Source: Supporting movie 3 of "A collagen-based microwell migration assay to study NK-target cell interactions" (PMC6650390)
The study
The authors embed human natural killer (NK) cells and target cells together in a 3D type I collagen gel inside small microwells (450 µm sides, 300 µm deep), film them for hours by confocal microscopy, and analyse NK cell migration, NK-target contacts and target cell fate.

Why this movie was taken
It is one of two example movies of NK and target cells in the gel. NK cells from healthy donors, cultured with IL-2 for 5-8 days, are labelled with Calcein red-orange (red). Target cells are the human leukemia line K562, labelled with Calcein green (green). Calcein marks the cytosol of living cells; the authors use loss of green signal as a readout of target cell death. Whole wells were imaged as z-stacks (10× objective, 36-39 sections about 8 µm apart) every 2 min; this is a cropped region in a single panel, and whether it is a projection or one plane is not stated. The printed clock runs from 0 to 320 min. Scale bar 10 µm.

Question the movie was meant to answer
How do individual NK cells move in the collagen matrix, do they contact target cells, and what happens to the cells over time?

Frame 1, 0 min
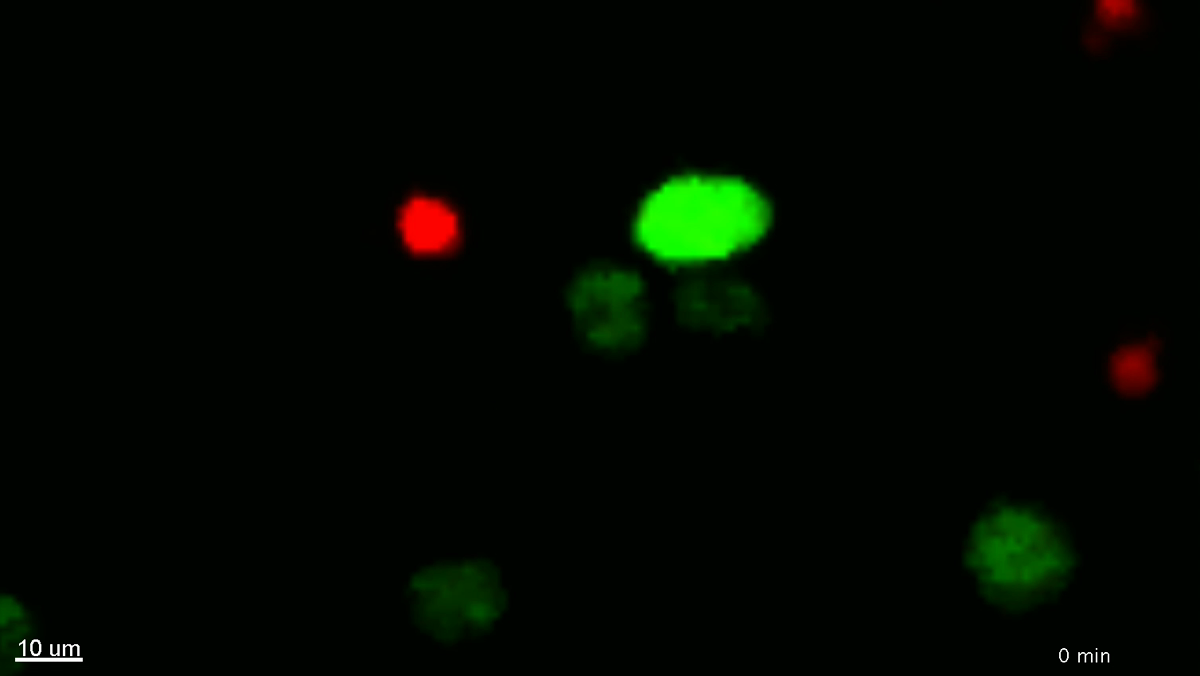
Human NK cells and K562 leukemia cells share a collagen gel, where an NK cell must crawl between fibres and touch a target before it can kill it. K562 cells are known to carry almost no HLA class I, so they give NK cells little inhibitory signal, and IL-2 culture primes NK cells further. After contact, a killer typically forms a synapse and releases perforin and granzymes, or engages death receptors. Calcein is held only by an intact membrane, so a target that is perforated or dies by lysis should lose its signal. The movie will test whether NK cells find targets, how long they stay and what follows.

At the start no NK cell is touching a target. The nearest, round, compact and about 9 µm wide, lies some 15-25 µm from a cluster of three K562 cells, with no clear leading edge; another NK cell near the right side has a small protrusion, perhaps a sign of motility. One K562 cell, oval and about 20 µm long, retains strong calcein, while its two neighbours and the scattered targets are dim and patchy. That probably reflects uneven loading, depth in the gel or earlier dye leakage, so dimness alone does not show death; each cell's change over time will.

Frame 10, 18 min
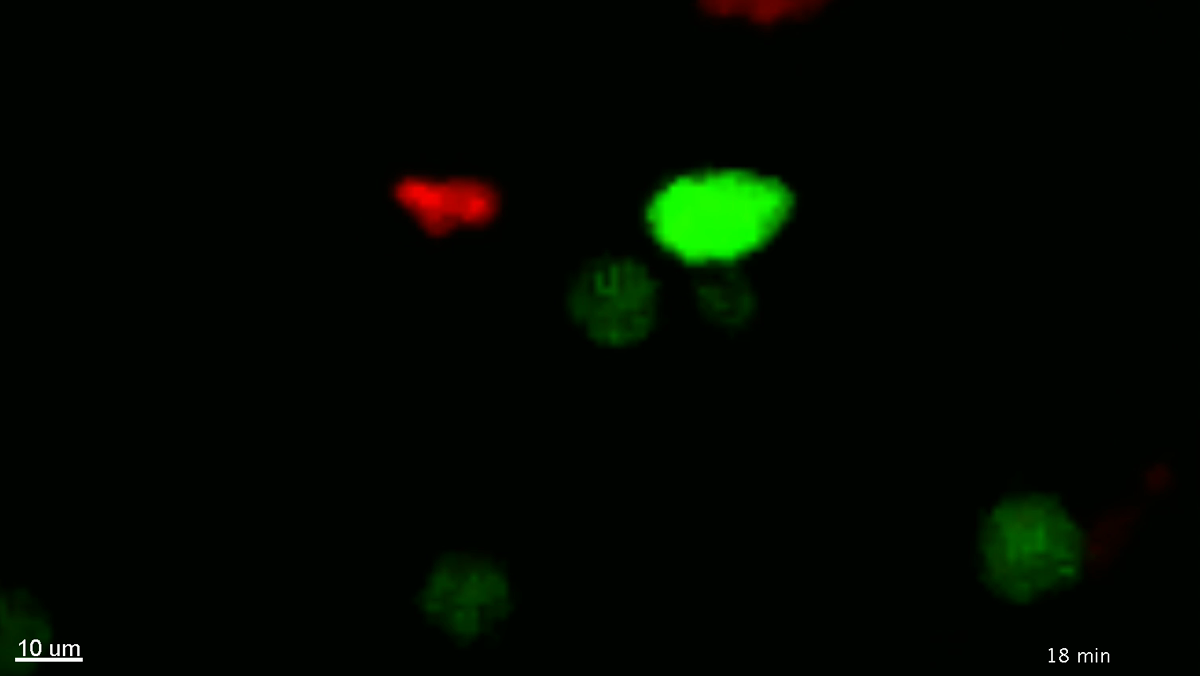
The NK cells are now polarising and moving, but each in its own way. The one nearest the cluster mostly probes: its rounded body stays almost in place while it pushes out a lobe toward the targets, pulls it back by about 12 min and extends another. By 18 min its calcein-filled cytosol has spread through an irregular body about 16 µm long, still roughly 15 µm or more from any K562 cell. Actin-driven protrusion with rear contraction probably underlies these cycles, which may test gaps between collagen fibres; one lobe toward a target does not prove chemotaxis.

The right-hand NK cell has travelled about 25 µm, stretched out, and now apparently touches the K562 cell below it, trailing a thin tail. Its dimming suggests thinning or a change in depth, so contact is uncertain. That K562 cell keeps its calcein, as does the bright one, so neither shows lysis. The faintest cluster member looks smaller, but its weak signal fluctuates too much to call death.

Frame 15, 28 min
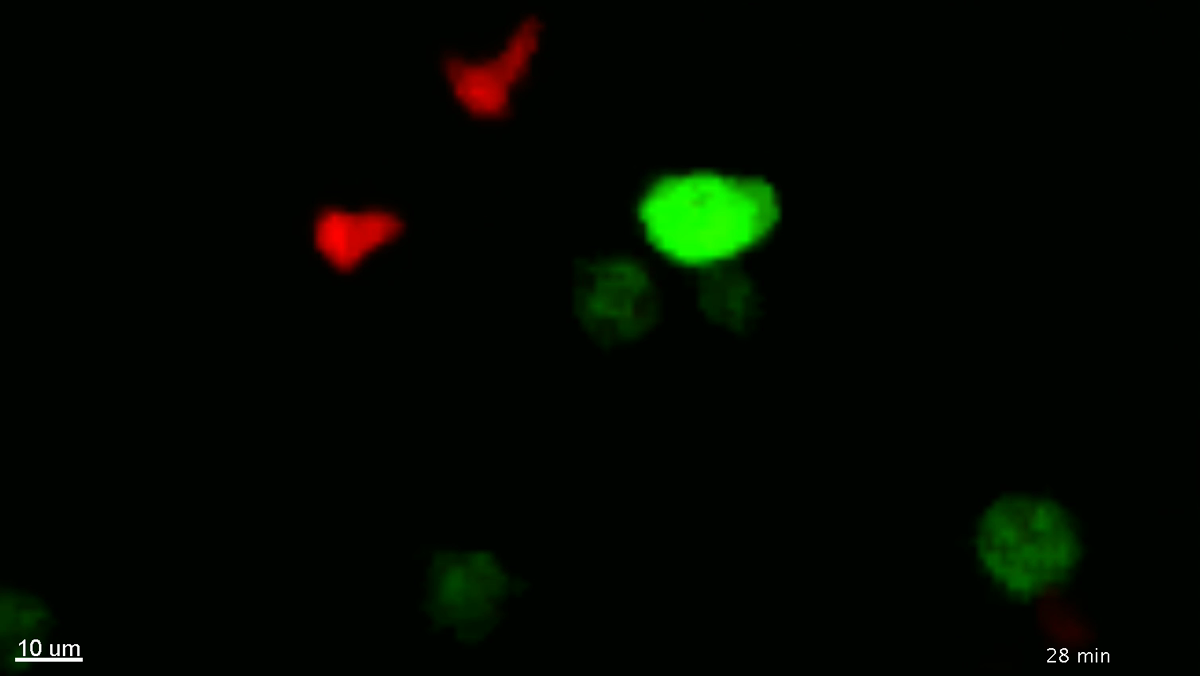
The NK cells search the gel by stopping, rounding up and repolarising, which redirects their crawling. The one near the cluster draws its two-lobed body into a compact sphere by 24 min, then extends a new lobe from another side and shifts about 7 µm between 26 and 28 min, ending some 25 µm from the nearest K562 cell. Its earlier lobe toward the targets therefore led to no contact, which weakens the case for attraction. Probably its actin-rich front collapsed and re-formed where the fibres gave way.

Another NK cell crawls in above it, briefly V-shaped and then trailing a thin rear tail, perhaps while squeezing around or between fibres.

The faint right-hand NK cell slides around its K562 neighbour to the lower side and stays close, possibly scanning its surface, though depth leaves contact unproven. That target keeps its calcein, so there is no sign of lysis. The bright K562 cell, untouched by any visible NK cell, now shows a dimmer lobe at one end: a protrusion, a bleb or an overlapping neighbour.

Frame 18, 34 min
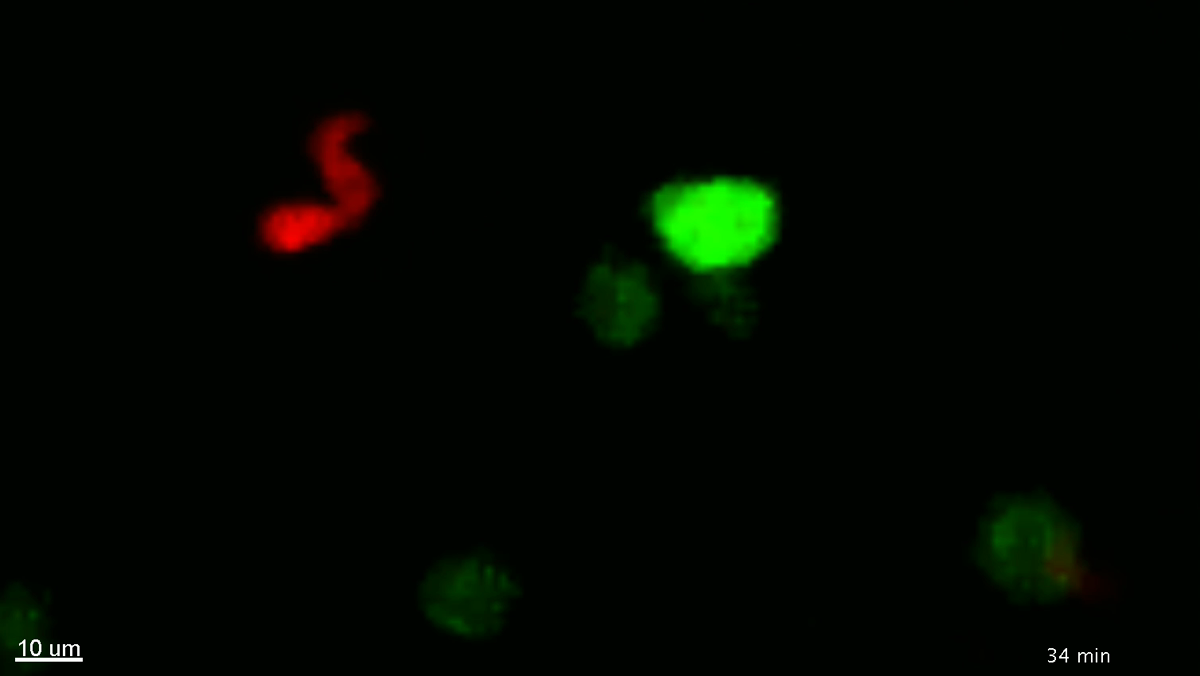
The paths of two NK cells now cross, so their search does not lead only to targets. The upper one keeps its front leftward and its thin tail behind, covering roughly 25 µm between 28 and 32 min. By 34 min it has apparently turned down into an S-shaped body touching or overlapping its neighbour, which has shifted about 8 µm farther from the K562 cluster. Whether they truly meet is open, because they may lie at different depths. Such bending without breaking probably reflects a pliable nucleus and cortex threading a winding path between fibres.

The right-hand NK cell overlaps its K562 neighbour's edge from 30 to 34 min with its tail still outside, strengthening the case for sustained contact and perhaps a synapse. That target loses about a third of its calcein between 28 and 30 min, in the same step that overlap begins, and stays at the lower level, while the dim K562 cell in the cluster holds steady. This fits a limited perforin leak that sealed again; a shift in depth is the main alternative.

The bright K562 cell keeps its dye while its dimmer lobe shifts ends, suggesting reversible reshaping, rotation or an overlapping neighbour.

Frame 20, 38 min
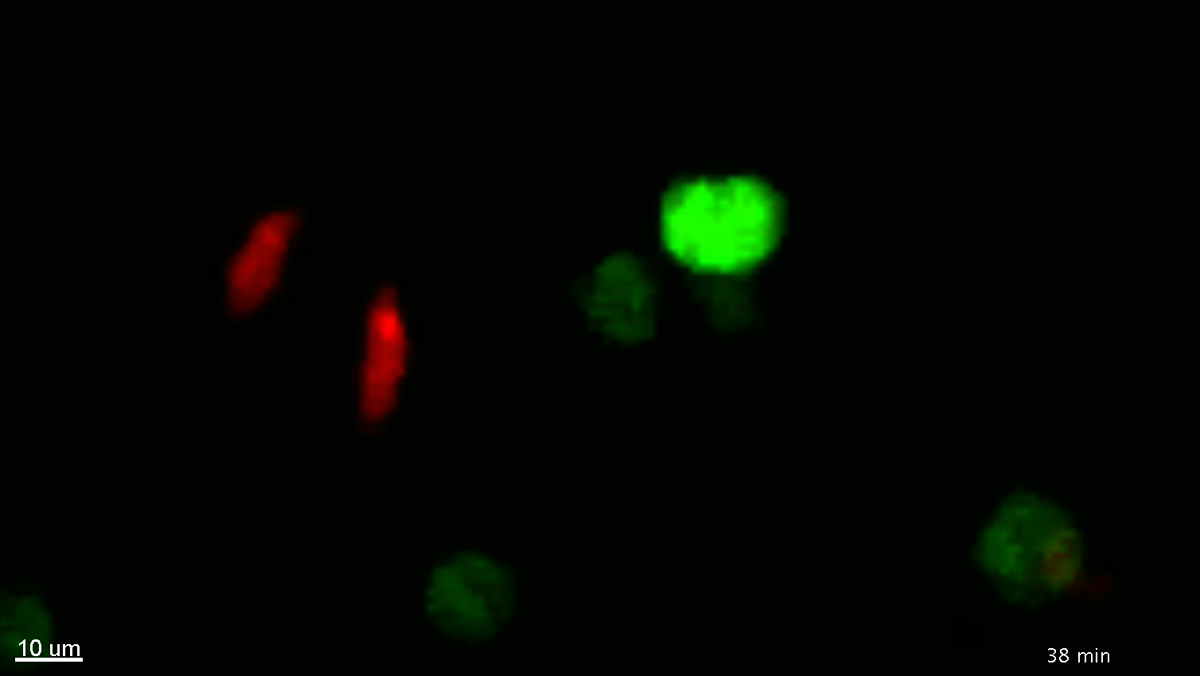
The two NK cells crawl apart, no longer overlapping by 36 min, so this was a brief encounter or only a crossing, not a stable pairing. The study's companion side view of this cluster shows the rounded partner but not the passing cell, so they probably lay at different depths. The S-shaped one straightens with a broad front and thin tail, then becomes a spindle about 20 µm long, advancing roughly 14 µm in each 2 min step. Such speed suggests low-adhesion amoeboid crawling, with actin extending the front and myosin drawing in the rear, probably along a more open path. Its brighter rear likely marks a thicker cell body. Its partner barely shifts at first, then elongates and moves about 5 µm away, again polarising out of a rounded pause. Neither reaches a K562 cell; the faster one passes the cluster without turning toward it.

The right-hand NK cell stays overlapped with its target, tail outside, consistent with prolonged engagement. That target's calcein holds at the reduced level it reached at 30 min, as expected if a small leak opened at first contact and was then repaired. The bright K562 cell loses its dimmer lobe and keeps its dye, so no lysis is evident.

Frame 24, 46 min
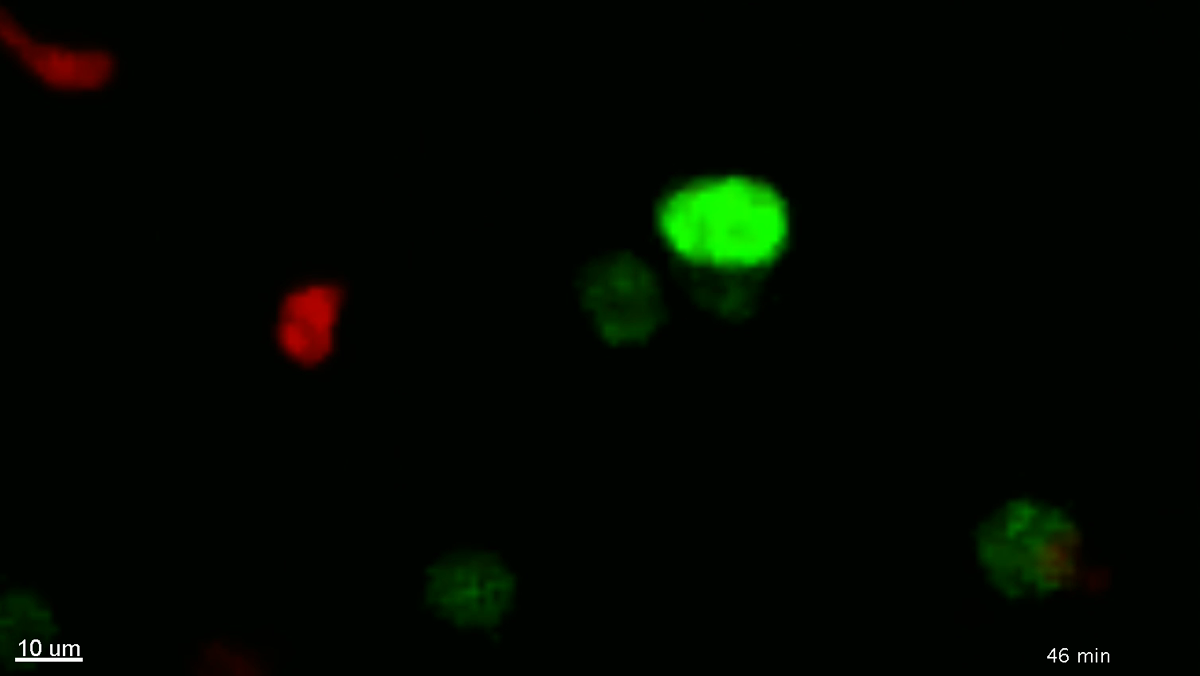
The faster NK cell appears to choose between two paths through the collagen. At 40 min its body has bunched up behind a blunt front and put out a faint side branch. By 42 min that branch has become the new leading arm, making a Y-shaped cell, and by 44 min the other arm is gone as the cell leaves, thin and dim. The lost arm pointed toward a K562 cell only about 9 µm away, so close range alone did not hold this NK cell. Probably competing actin-rich fronts test gaps until one wins and myosin pulls in the other.

Its former partner rounds up by 40 min, its calcein brightening as the cytosol becomes thicker, then repolarises and moves about 7 µm between 42 and 44 min. Another NK cell crawls in, front broad and tail thin.

The right-hand NK cell has now overlapped its target for at least 16 min, strengthening the case for stable engagement. That target's calcein only flickers, so no lysis is evident.

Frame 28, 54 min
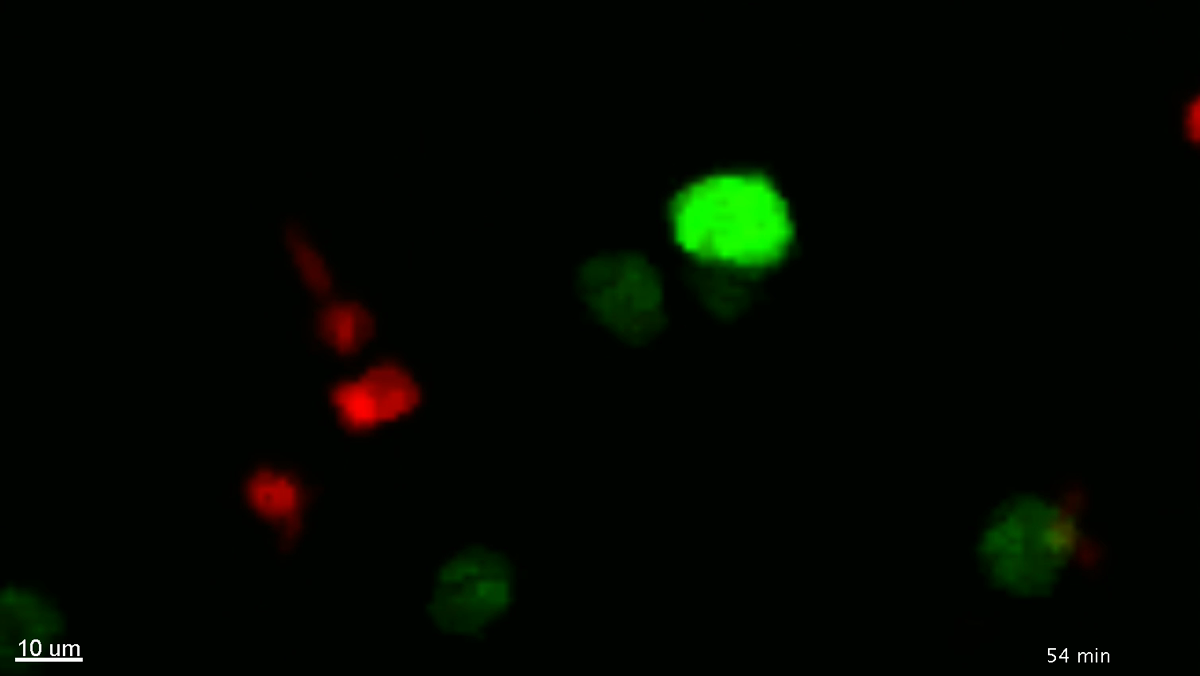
Three NK cells now draw together in view, away from any target, though they may be at different depths. The newcomer from above moves fastest but unevenly: about 20 µm between 46 and 48 min, bunching to two lobes by 50 min, fanning out by 52 min, then another 17 µm or so. By 54 min its rounded front and thin rear look almost separate, probably joined by a neck too narrow to retain visible calcein, as if squeezing through a tight pore. It enters an area the NK cell ahead has just vacated; if the two are level in depth, it may be using the same channel. That cell has crept about 15 µm, bent its front sideways and bunched up. A third arrives from below and compacts, tail behind. None reaches a K562 cell.

The right-hand NK cell, overlapping its target for some 24 min, now shows two arms outside and only a narrow overlap at the edge. It is re-spreading, or perhaps starting to detach. That target's calcein has held steady since its early drop at 30 min, so prolonged engagement has not yet produced visible lysis.

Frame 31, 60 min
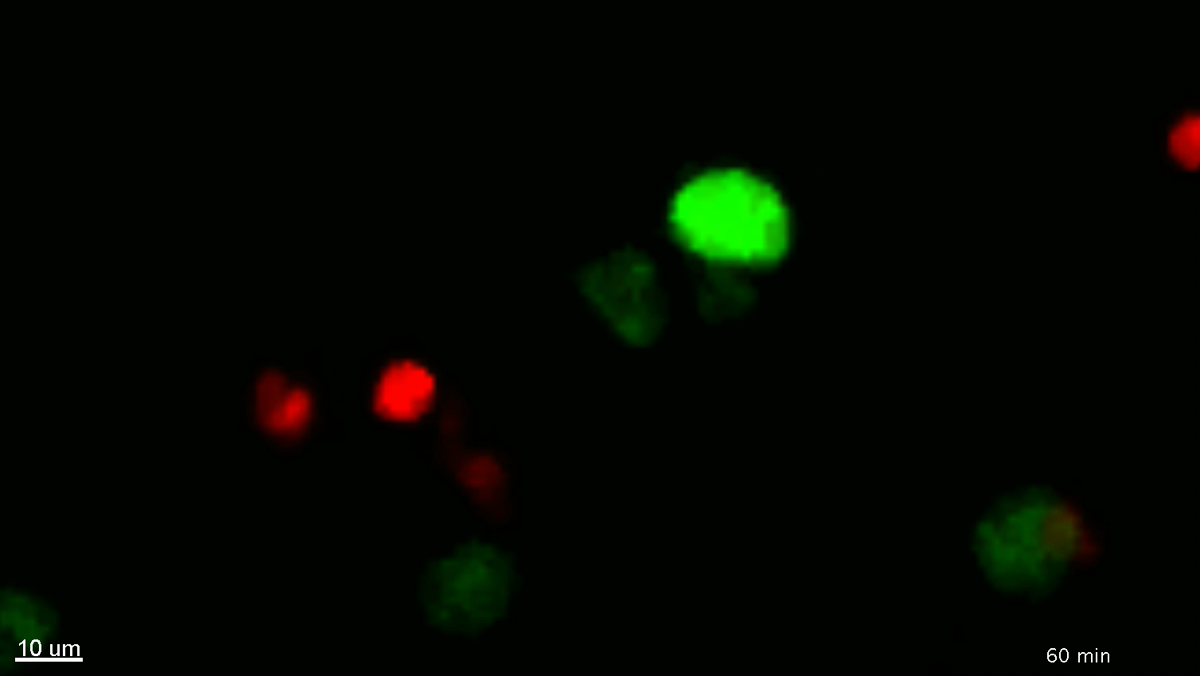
The NK cell that came in from above now crawls past another NK cell and closes on a target. By 56 min its front and rear have become one continuous spindle, which supports the idea that a thin neck joined them. It meets the NK cell ahead, apparently slides around it, and emerges very dim about 17 µm farther on at 58 min. By 60 min it trails a faint tail, its front about 4 µm from a K562 cell. Its dimness probably reflects stretching or a change in depth. Direction alone does not prove attraction.

The cell it passed draws its lobes into a compact sphere, brightening as its cytosol thickens. The third nearly meets that cell at 56 min, turns aside, then stalls with two lobes, probably competing fronts.

The right-hand NK cell withdraws its arms and overlaps its target more broadly, so it re-engaged rather than detached. After some 30 min of overlap that K562 cell still holds its calcein, with no lysis evident.

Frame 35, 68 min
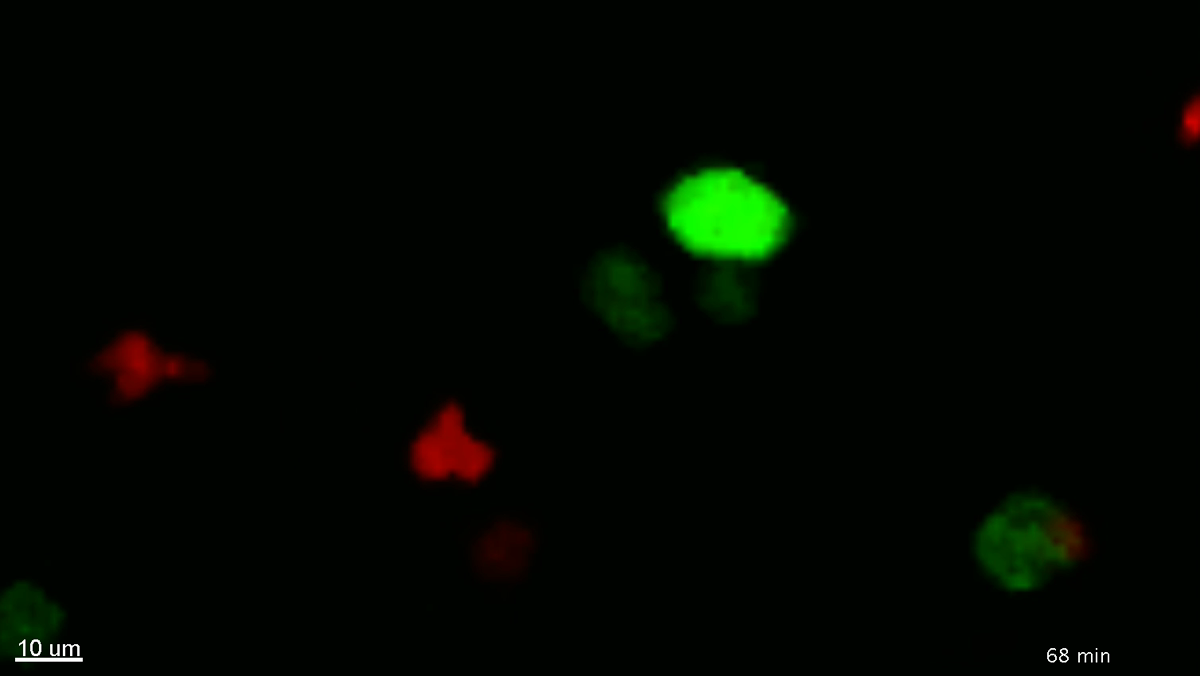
An NK cell has apparently made the first kill of the movie. At 60 min the dim newcomer lay just short of the K562 cell below it; by 62 min it has rounded up against that target, which still holds most of its calcein. By 64 min the target's signal has gone except for a faint speck, and it does not return by 68 min. Loss this fast, within about 4 min of first visible contact, fits perforin opening the membrane and releasing the dye; death-receptor killing is the slower route (PMC10175623). But not even a dim outline is left, so displacement out of the imaged depth, or damage to an already weakened cell, remains possible. The NK cell stays rounded beside the site.

The right-hand NK cell, overlapping its target for some 38 min, has caused no further calcein loss since the drop at first overlap, so contact time alone does not predict killing. Perhaps its synapse is incomplete or too few granules were released.

The stalled NK cell rounds, repolarises and crawls some 20 µm away from the others. The compact one puts out three lobes and shifts about 9 µm toward the apparent killer.

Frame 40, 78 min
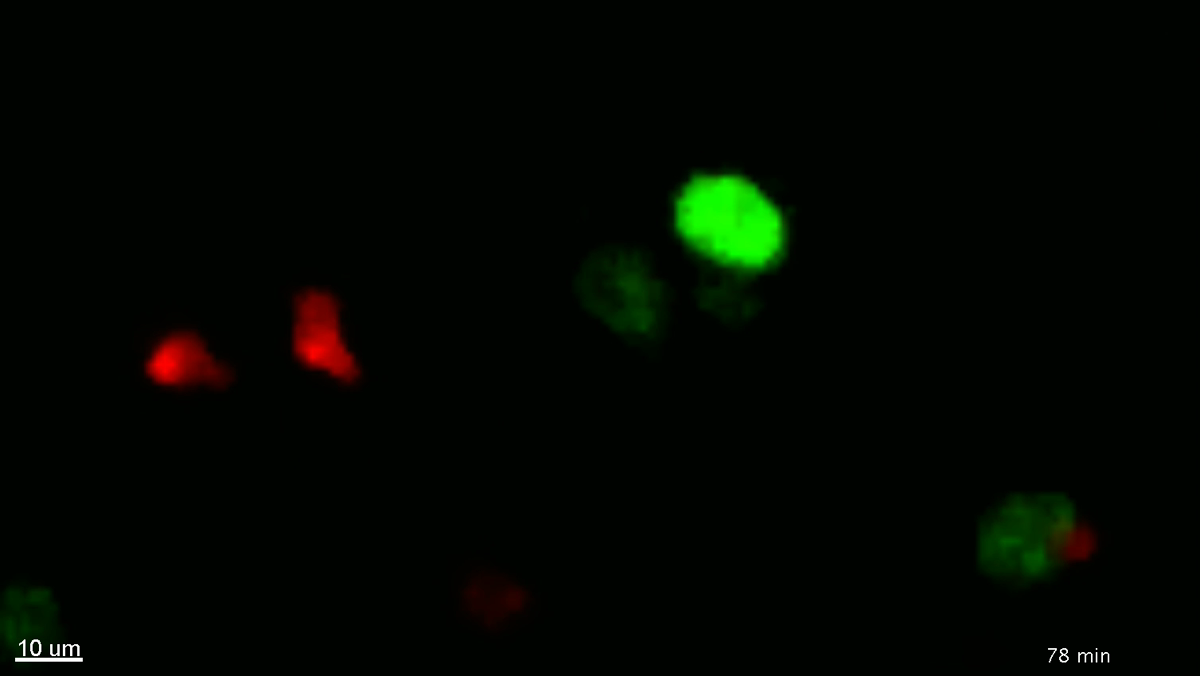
The apparent killer now leaves the place where it rounded up. It elongates by 70-74 min and creeps about 7 µm onward, probably through the space its target occupied, while remaining dim. The target's calcein stays absent, so this fits an NK cell detaching and resuming its search after a hit, although a dead K562 cell without dye would be invisible here.

The NK cell that had shifted toward the killer at 68 min pulls in its lobes, repolarises and crawls about 25 µm away from it, so that earlier shift does not support recruitment to the kill. The other free NK cell, which had been moving away, reverses after 70 min and moves back about 10-12 µm, probably by building a new front at its former rear.

The right-hand NK cell, after about 48 min of overlap, compacts and sits mostly outside its target's edge. That could be early detachment, but it has re-engaged before. That target keeps its calcein, as does the bright K562 cell, which only becomes rounder and tilts.

